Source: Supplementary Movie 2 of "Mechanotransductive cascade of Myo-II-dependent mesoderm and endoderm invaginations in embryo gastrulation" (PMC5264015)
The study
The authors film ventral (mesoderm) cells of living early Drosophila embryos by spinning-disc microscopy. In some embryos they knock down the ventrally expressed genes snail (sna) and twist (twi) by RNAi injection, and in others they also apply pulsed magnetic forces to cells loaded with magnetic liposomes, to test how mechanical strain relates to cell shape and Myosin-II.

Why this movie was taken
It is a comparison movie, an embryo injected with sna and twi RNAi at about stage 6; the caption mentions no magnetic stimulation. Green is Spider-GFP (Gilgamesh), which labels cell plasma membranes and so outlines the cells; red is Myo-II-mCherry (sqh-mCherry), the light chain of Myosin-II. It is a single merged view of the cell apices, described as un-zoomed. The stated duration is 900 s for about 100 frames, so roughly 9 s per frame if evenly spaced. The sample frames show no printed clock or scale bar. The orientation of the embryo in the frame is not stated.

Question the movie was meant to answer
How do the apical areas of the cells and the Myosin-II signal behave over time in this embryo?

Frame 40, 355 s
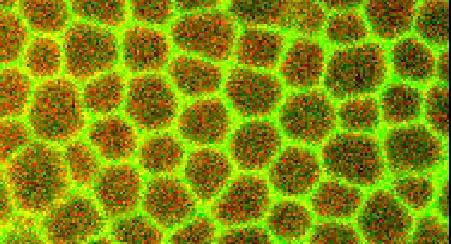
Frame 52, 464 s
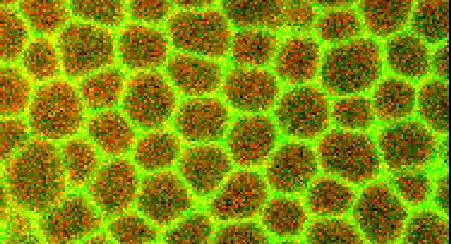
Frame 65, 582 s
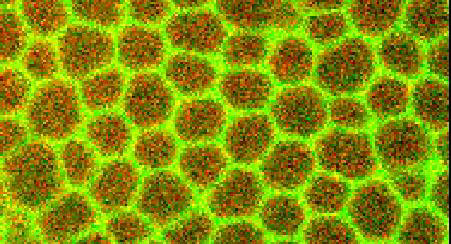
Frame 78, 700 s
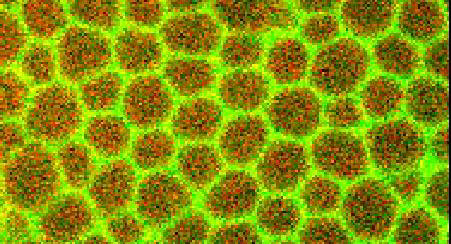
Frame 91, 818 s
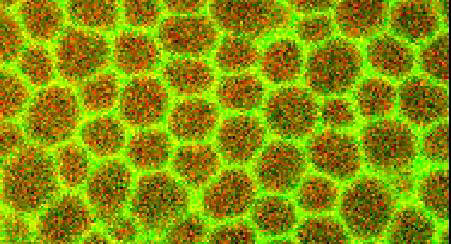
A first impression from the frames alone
A single small cell loses its apex over about nine minutes and its neighbours close over it, without a furrow. Frames: the cell is distinct at 0-236 s, is smaller and triangular by 355-464 s, is hazy by 582-700 s, and is almost gone by 873-900 s, when the large cells flanking it share a contact across the site. No bright Myosin-II ring or lasting medial patch accompanies this. Inference: the apex is being covered, is sinking below the section, or is closing, in an embryo where the coordinated inward pull should be missing. It resembles delamination of one cell, which the background does not predict. One plane cannot separate sinking from true removal.

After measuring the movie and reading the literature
Small cell vanishes from a non-furrowing fly embryo
In one fly embryo treated to block inward folding, 1 of 29 measurable surface cells shrank and vanished from the filmed plane over about nine minutes, but a single plane cannot show whether it left the sheet or only slid below the focus.

The deciding tests are missing: there is no z-stack, no nuclear or death marker, and no second unstimulated sna twi RNAi movie. What follows concerns one cell in one plane of one embryo.

In this embryo the filmed sheet does not fold, and 28 of 29 cells tracked inside the frame end at 0.67-1.05 of their starting area (mean 0.89, SD 0.11). The remaining cell ends at 0.15. It holds about 2000-2100 px for the first three minutes, is near 1500 by frame 40, declines slowly to about 1200 by frames 61-65 and is 150 at the end. Its dark interior fills with membrane signal, and the raw frames show the same course. The first reader's observation stands, with two corrections. Two more cells at or near the frame edge also fade, one of them hazy from the start. And the end state is a bright, hazy wedge between three cells, not a clean new contact.

Why it vanished is untested. Red signal in its middle rises, but as much as in ordinary cells, and its rim does not brighten. The channel is noisy, and in another figure is described as taken 1 micrometre lower, so a weak signal could be missed. The border with the large upper neighbour blurs first; I infer a tilted wall, with the neighbour overlying a sinking apex. A local change of plane is a serious rival. Small cells shrink more across the field (Spearman 0.39, p=0.04), interiors brighten late, and hazy cells lie near the edges. Against a global shift, the focus metric is nearly flat after frame 50 and adjacent cells keep or gain area, though partly by entering the view or taking over the label.

The sna RNAi control is weak. None of 83 or 74 tracked cells fell below half, but the two movies show one embryo, the genotype differs, an earlier segmentation gave apparent losses I judged to be errors, and the 534 s movie ends before the main cell itself had crossed that line. One of 29 against none of 83 is not a difference (exact chance 0.26).

The source paper does not report the event in what I read. It captions the movie 'no constricting cell' and plots one flat representative cell over about 340 s. One cell does not overturn that average, and Twist falls only 46% after RNAi. The nearest opened paper describes single-cell ingression in a midge. This is a real but ambiguous observation of low generality.

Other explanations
(1) Optical sectioning: local plane or curvature change, so a cell with a slightly lower or tilted apex leaves the section without its apex changing. For: small cells shrink more (Spearman 0.39, p=0.04), interiors brighten after frame 60, hazy cells lie near frame edges. Against: the global focus metric is nearly flat from frame 50, and immediate neighbours keep or gain area, though cell 69 was entering the view and cell 45's gain is partly label takeover. About 33%. (2) True ingression or delamination with apex closure. For: net loss over about 9 min with neighbours closing in. Against: no myosin ring or medial patch, blurred borders, no clean final contact line. About 14%. (3) Dying or incompletely formed cell dropping out. For: injected embryo and one cell already hazy at frame 1. Against: no fragments or blebs seen; no death marker. About 4%. (4) Pure segmentation, splice or bleaching artefact: contradicted by the raw frames. Under 1%.

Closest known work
PMC5042651 is the nearest paper opened (selected passages): in the midge Chironomus, mesoderm cells leave the blastoderm singly and stochastically where fog and t48 do not act early. Same: individual rather than collective loss when Fog/T48 input is expected to be low. Differs: species, and twist and snail orthologues are present there. Left as new, if it were real ingression: a single ventral cell lost in an unstimulated sna twi RNAi Drosophila embryo, which is not established here. Abstracts only: PMC10171865 (ratchet-like apical constriction of single ingressing mouse cells) and PMC6015755 (neuroblast delamination in Drosophila; that it normally starts after stage 6 is established knowledge, not checked). Five title/abstract searches found no report of this event; that is a limited search.

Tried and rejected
First segmentation seeded at frame 1 over-split cells and gave bad identities; reseeded at frame 40. First control tracking gave apparent losses in the sna RNAi movies (1 of 93 in Movie 5 and 5 of 89 in Movie 10 below 0.5). I took these as over-splitting and label swaps, since several started as fragments and sites of the larger ones were occupied by another label; forward tracking with stronger smoothing gave 0 of 83 and 0 of 74. This zero therefore comes from a changed method that was not rerun on the main movie. The main movie as a crop of the sna RNAi embryo: best match 0.24 at the scales tried, no evidence. A broader matching script returned nothing. Myosin rise in the cell rejected as specific because other cells show it.

